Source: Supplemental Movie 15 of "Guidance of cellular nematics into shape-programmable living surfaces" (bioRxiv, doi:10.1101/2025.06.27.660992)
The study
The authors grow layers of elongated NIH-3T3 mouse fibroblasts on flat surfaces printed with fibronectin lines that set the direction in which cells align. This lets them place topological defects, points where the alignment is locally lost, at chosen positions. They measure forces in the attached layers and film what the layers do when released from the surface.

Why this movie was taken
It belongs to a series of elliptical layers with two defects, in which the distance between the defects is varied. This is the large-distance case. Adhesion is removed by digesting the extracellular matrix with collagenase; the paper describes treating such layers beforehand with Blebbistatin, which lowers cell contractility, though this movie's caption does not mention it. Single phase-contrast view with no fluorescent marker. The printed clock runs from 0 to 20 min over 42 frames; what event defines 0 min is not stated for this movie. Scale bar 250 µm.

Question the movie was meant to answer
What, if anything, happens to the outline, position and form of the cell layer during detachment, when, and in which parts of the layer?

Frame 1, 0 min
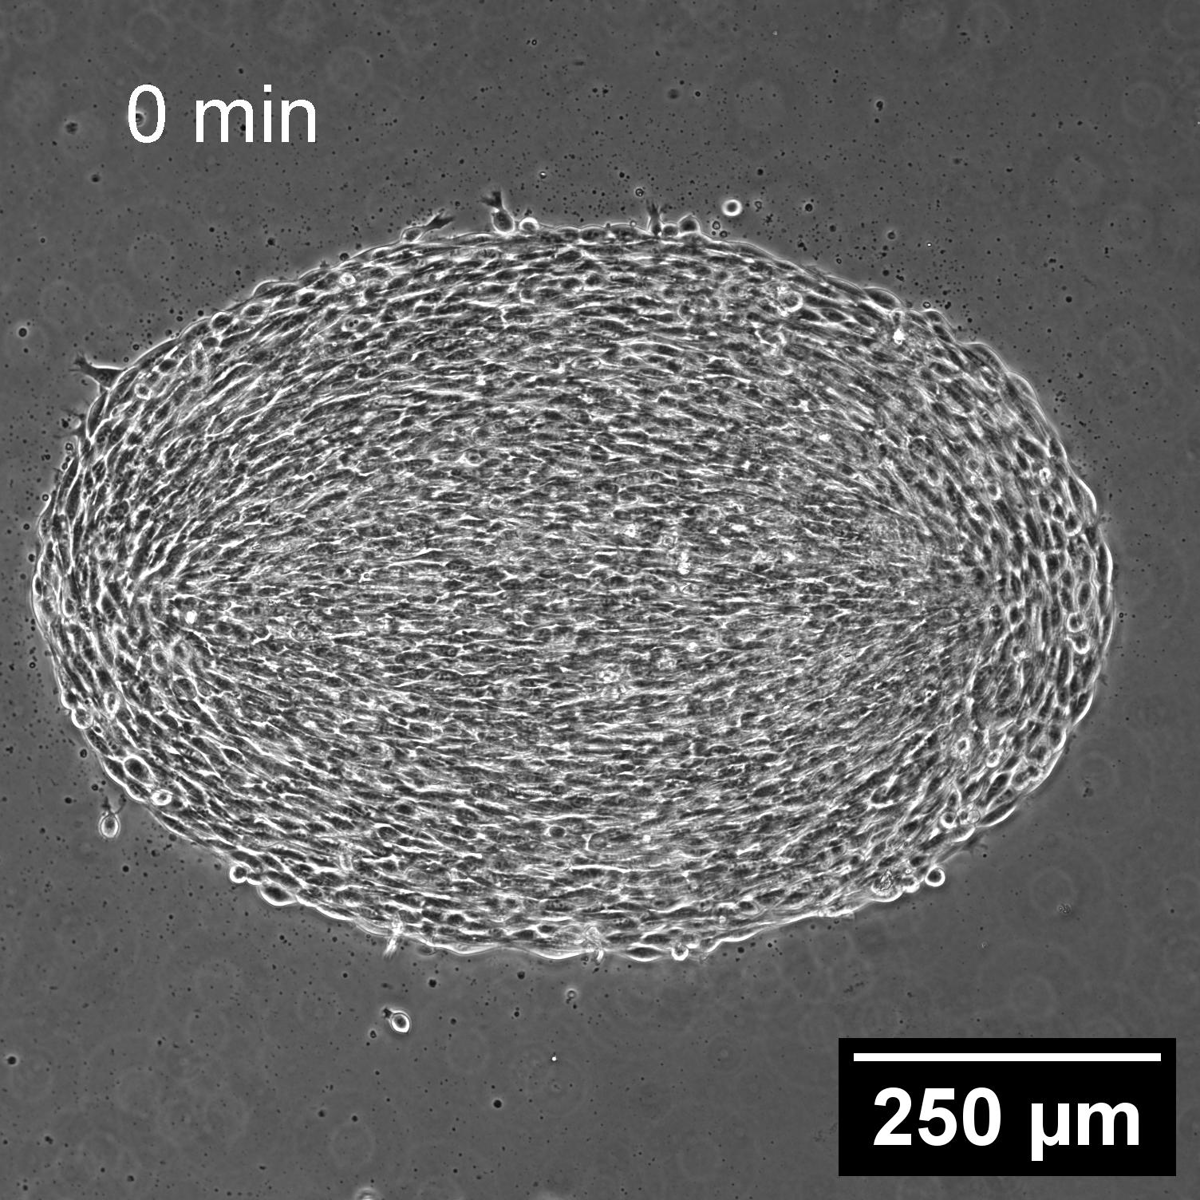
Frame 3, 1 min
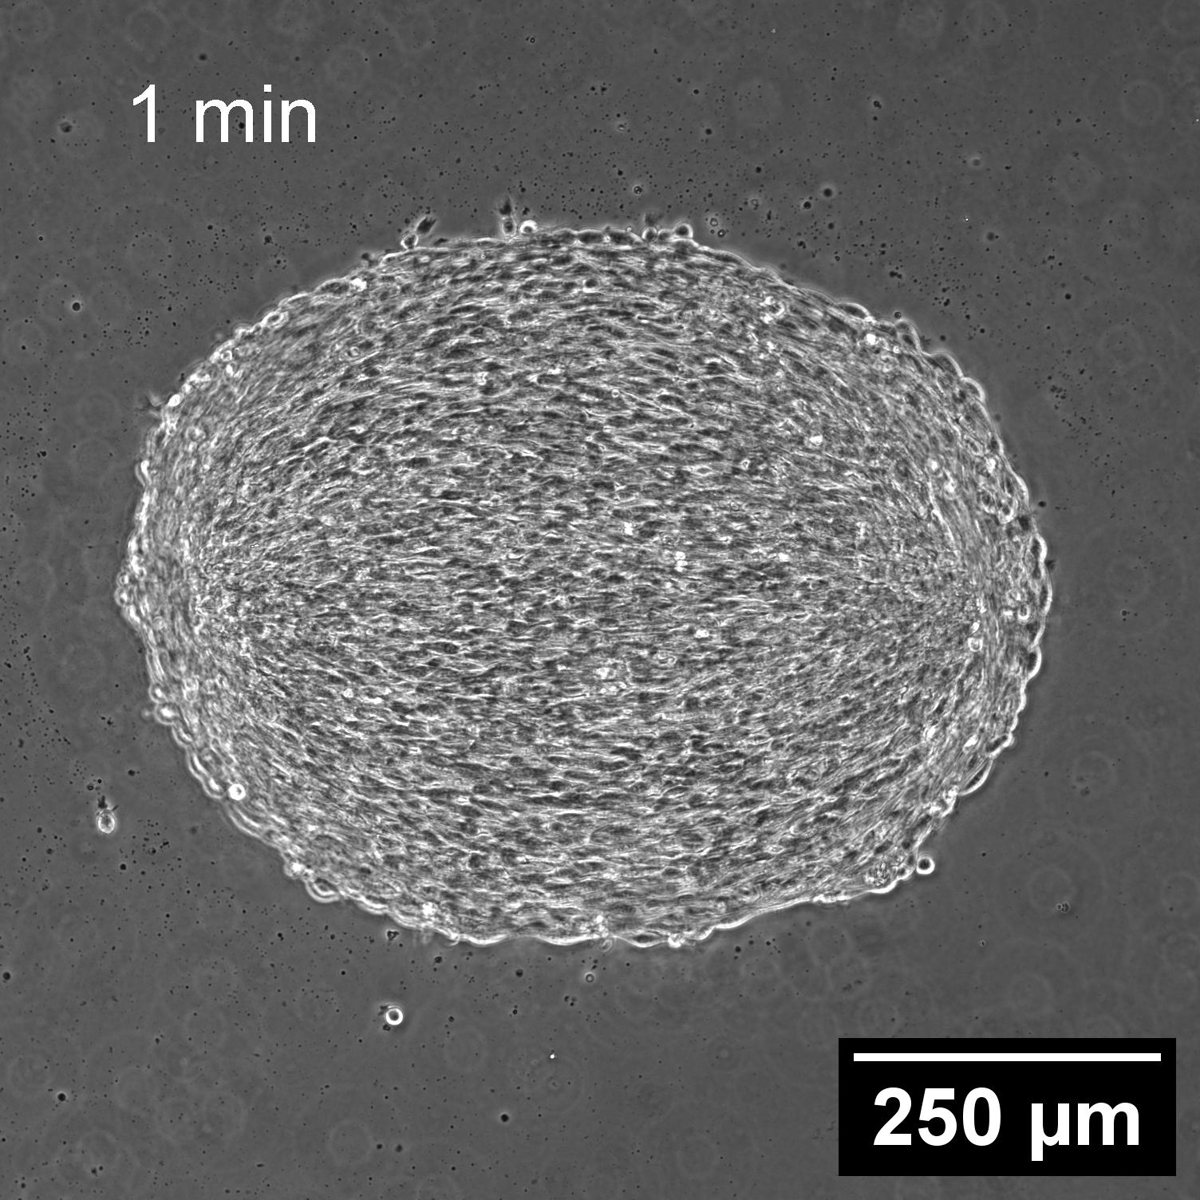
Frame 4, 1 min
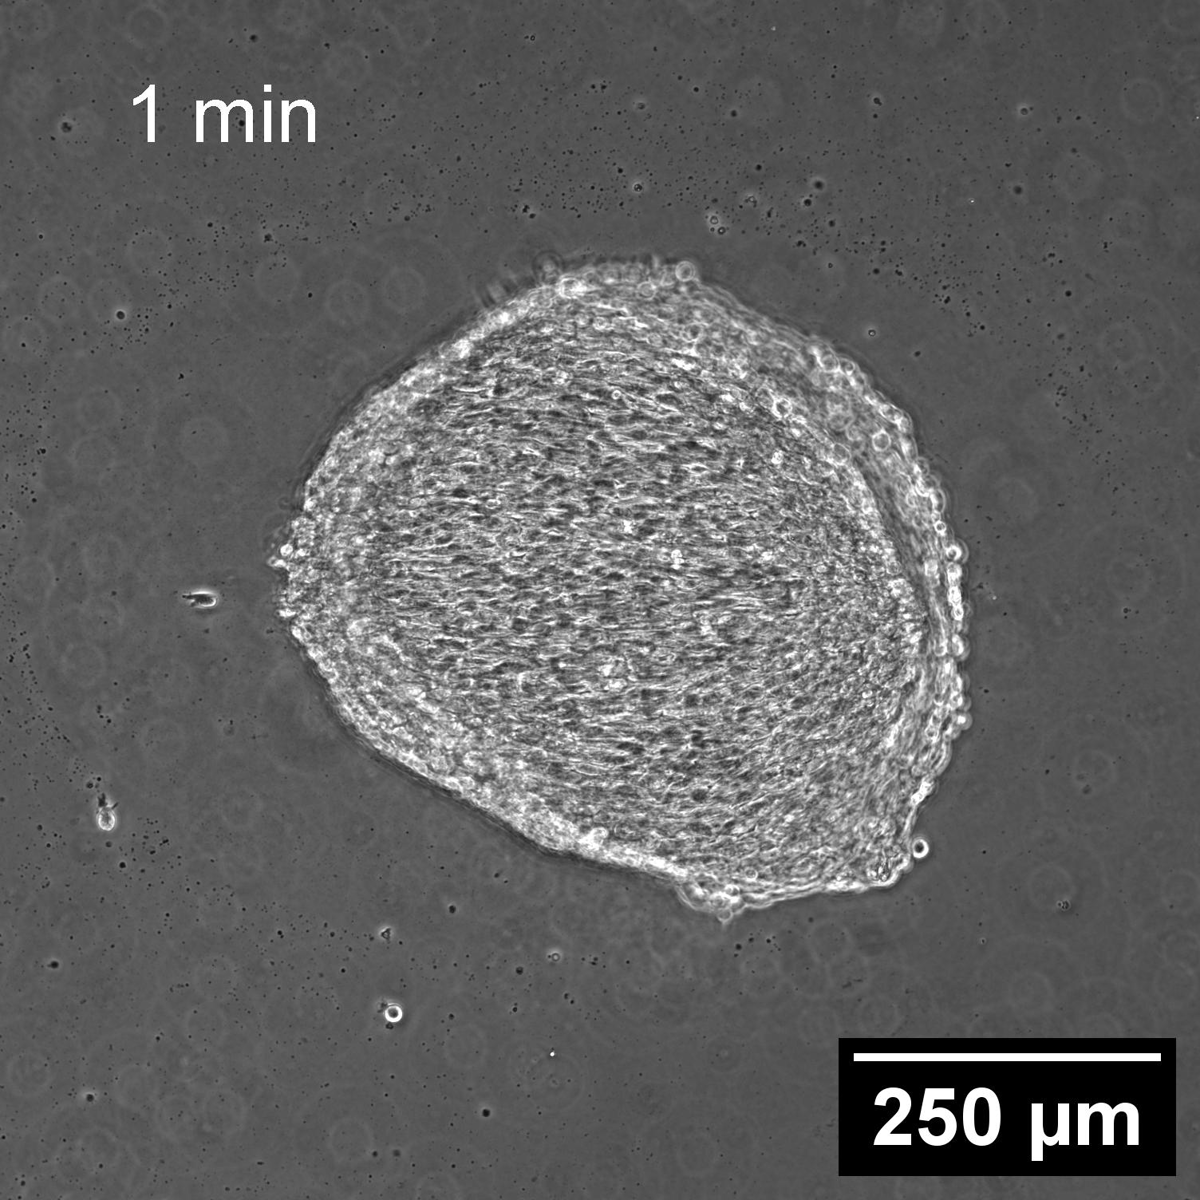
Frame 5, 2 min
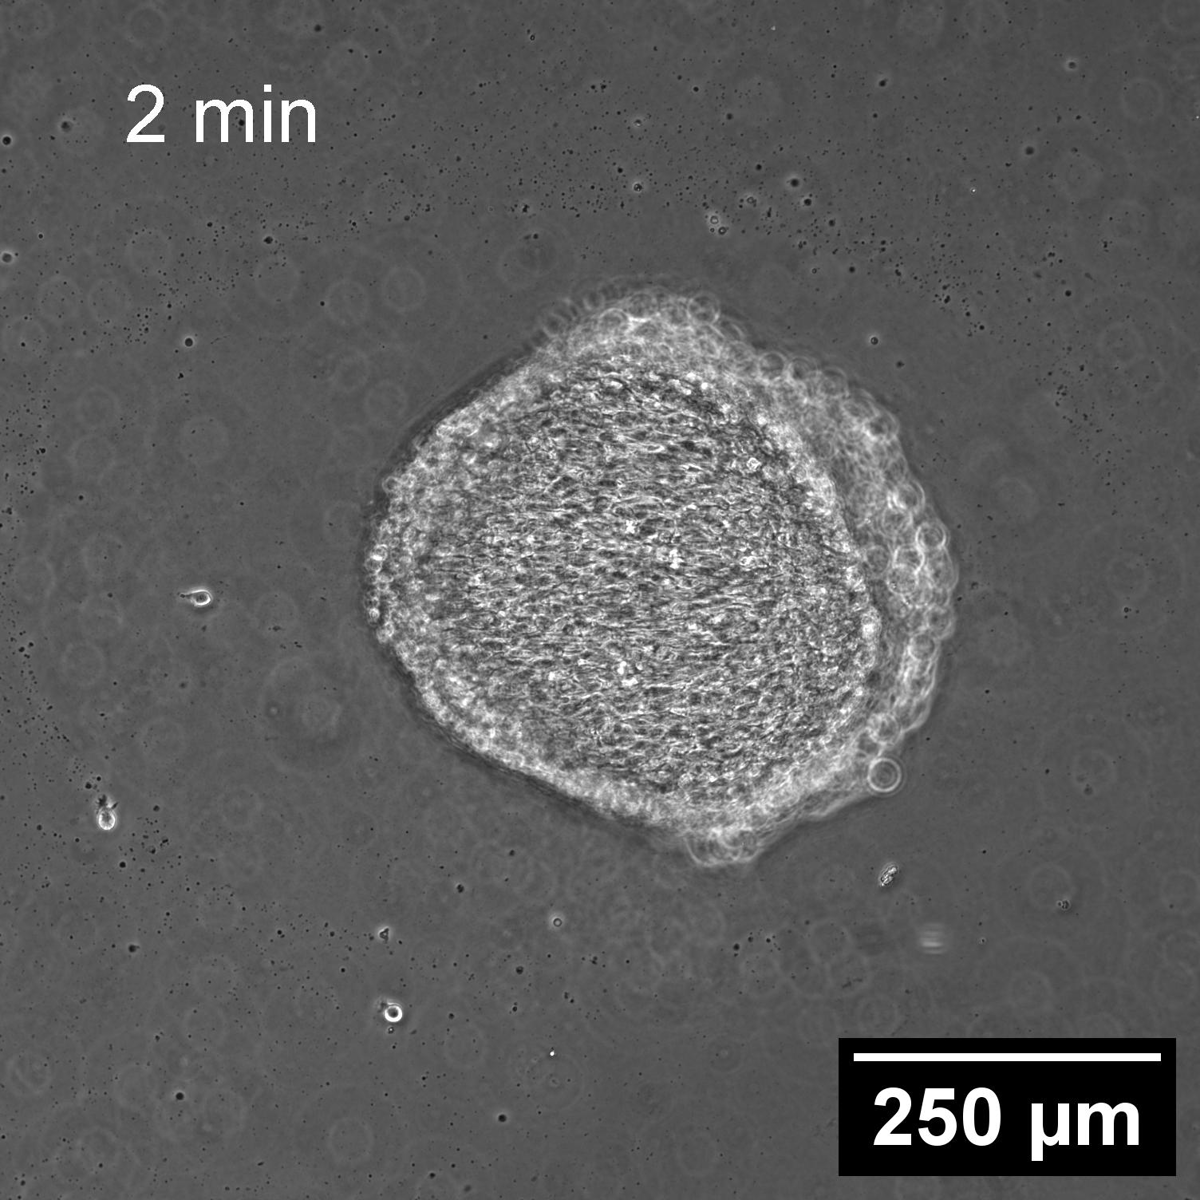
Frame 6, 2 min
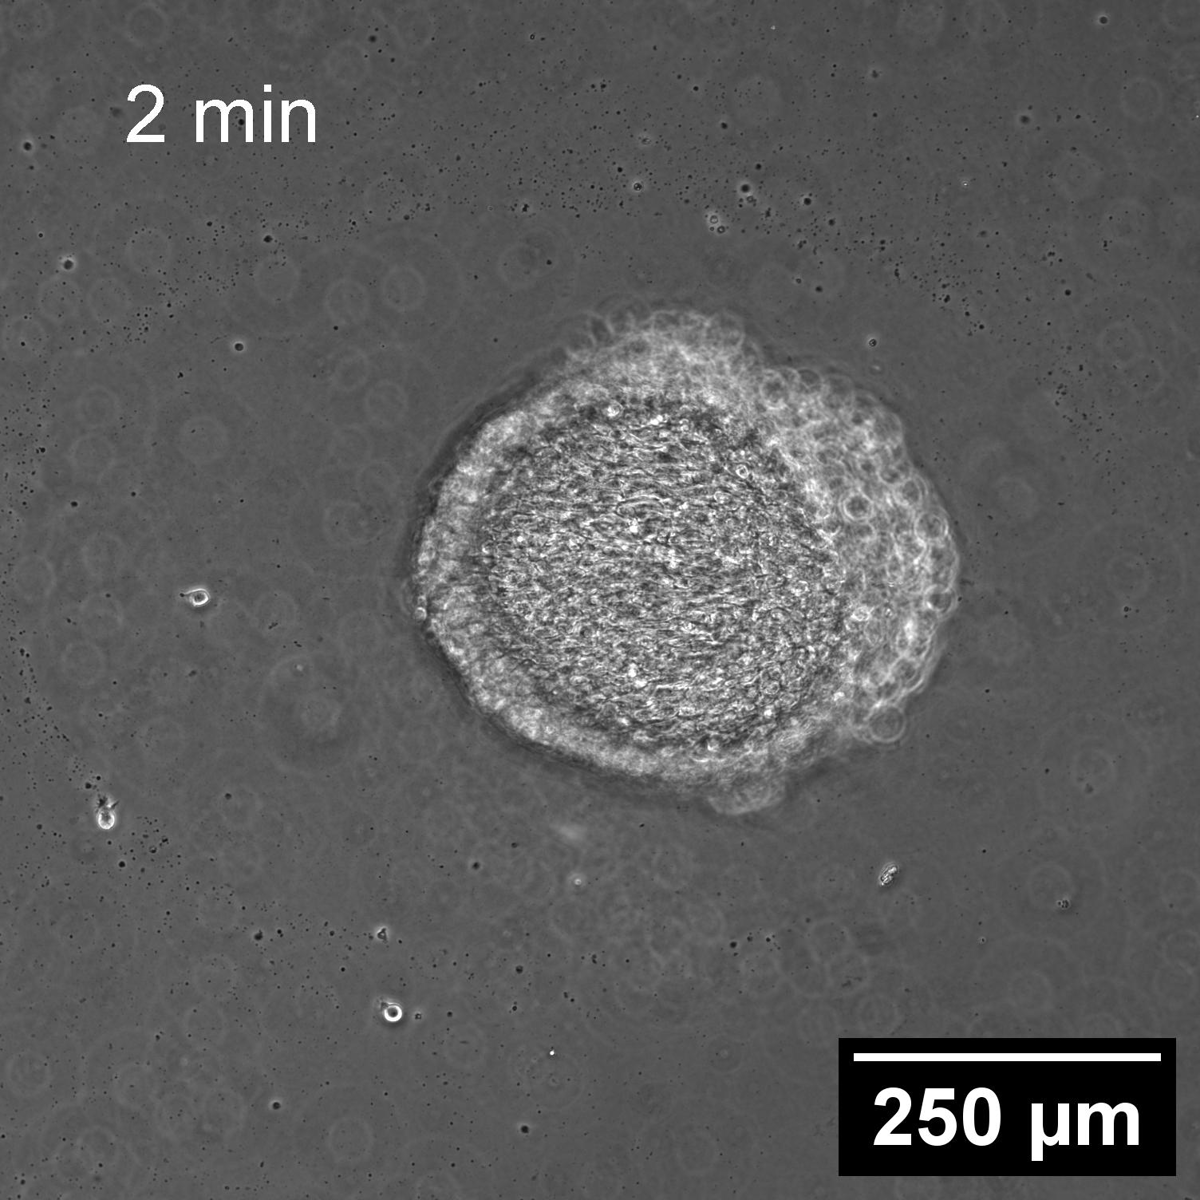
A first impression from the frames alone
Isolated cells outside the layer stay in place about 10 min longer than the sheet. Seen: two small rounded cells beyond the lower flank, on the faster tip's side, hold their positions while the sheet recoils at 1-4 min. They first move at about 12-13 min; one is soon gone and the other disappears at about 16 min. Inference: digestion of single-cell anchors was probably incomplete when the sheet let go, so the sheet's own tension may have peeled it from weakened anchors. The isolated cells would then act as an internal low-tension reference. Caveat: drifting clumps pass nearby at about 12 min and may have knocked them loose, and these cells may adhere differently from sheet cells.

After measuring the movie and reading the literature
Stray cells let go minutes after the sheet
When collagenase frees a fibroblast sheet it pulls inward within minutes, but the stray cells and clumps followed beside such sheets (12 of 12, in 4 movies) stayed behind and let go from about 4 to more than 20 minutes later; why is untested.

What cannot be decided comes first. No movie varies tension or enzyme dose, or places single cells on the pattern by design, so the cause of the delay is untested.

The delay itself is real. Fibroblasts hold to a dish through adhesions to the matrix beneath them, which collagenase loosens. Here the sheet loses about three quarters of its projected area by about 3.5 min, while two cells outside it are still fixed once drift is removed. They are not plain round bodies at first: both have dark processes that shrink over minutes. Cell A creeps from about 6-7 min, jumps at about 11.7 min and is gone at about 15.6 min. Cell B leaves at about 12.2 min, with a drifting clump some 80 px away just before, so its exact time may not be its own.

In the three other movies that can test it, 10 of 10 stray cells or clumps followed also outlast the start of recoil. Two further movies are too short or show only debris. Of all 12 objects, 7 lag by 10 min or more and 5 by only about 4-9 min, so ten minutes is not a general value. The clearest repeat is a single cell in S22 that draws in its processes, is round by frame 20 and shifts only at about 20 min.

The first reader missed one cell that the sheet uncovered on its own footprint, still elongated. It rounds within about 4 min and stays to the end. It suggests that not every anchor was cut when the sheet left. But it is one cell: a search of four other movies found no further clear case.

Incomplete digestion is therefore likely for the stray cells. Tension-driven peeling of the sheet is plausible: traction is focused near the tips, and related layers peel with no enzyme once cut (PMC13274700). A plain rival is nearly as good: stray cells lie on a passivated surface and may use anchors that collagenase cuts poorly, while the sheet comes away with its own matrix. Low contractility also slows rounding (PMC10165398), and Blebbistatin is likely here. The stray cells are not a clean low-tension reference.

The paper times sheet detachment at about 450 s of enzyme (Fig. S8). If this movie starts at recoil, the difference in enzyme time is two- to threefold. Figs. 5B and 6 show stray cells staying put without comment in the passages read. This is a modest, repeatable observation with an ordinary likely cause; small on-pattern islands with and without Blebbistatin would test it.

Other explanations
1. Different anchors (about 35%): the sheet sits on a cell-made, collagen-containing mat that collagenase cuts, while stray cells hold to fibronectin, polylysine or serum protein that it cuts poorly. For: the outside cells lie off the pattern on passivated PEG (Methods); C never leaves; lags vary; almost no cells stay on the footprint. Against: the stray cells do retract and mostly leave. Not separable from the best explanation here.
2. Released together, but stray cells merely rest on the bottom until flow moves them (about 10%). For: A, B, C and the S22 single cell are round for minutes before moving or to the end; the S22 cell is round by frame 20 and moves only at 42. Against: many still show spread processes after the sheet has left, and loose clumps drift past them.
3. Dead cells or debris (under 5% for A, B, C and the S22 single, which change shape; likely for the refractile body and the S19 object; open for the S22 pair).
4. Knocked loose by clumps: may set B's exact time, not the lag itself.
5. Drift, focus or repeated frames: excluded.

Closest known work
PMC13274700 (passages opened), the nearest: NIH-3T3 layers on patterned PDMS peel themselves off once the edge is cut, no enzyme, and 'only very few fibroblasts are left'. Same: a cohesive layer tears itself free, few cells stay. Differs: mechanical release; no timing of isolated or leftover cells in the passages read.
PMC10165398 (passages opened): single HeLa cells in Accutase at 22 °C round over about 15 min; ROCK inhibition leaves them spread. Same: slow rounding of single cells, slower with low contractility. Differs: enzyme, cell, temperature; no sheet.
PMC6398478 (abstract only): MDCK layers detach from alginate tubes by contractile stress.
Left as new: only the side-by-side timing of stray cells and sheet in one collagenase dish. Five searches of titles and abstracts found no such timing; that is a limited search.

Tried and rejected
Stage drift or frozen frames: rejected. Debris nature of A and B: rejected from shape change. Clump strike as the cause of A's release: no object seen near beforehand. A common release time: rejected, about 4 to more than 20 min. Left-behind cells as a general feature: not supported, one clear cell. Automatic tracking of the S17 object failed (correlation 0.2-0.5). Sheet segmentation after about frame 35 is contaminated by floating clumps and not used. The earlier loss of correlation for the S22 single cell is now resolved as a real shift at frames 42-43.

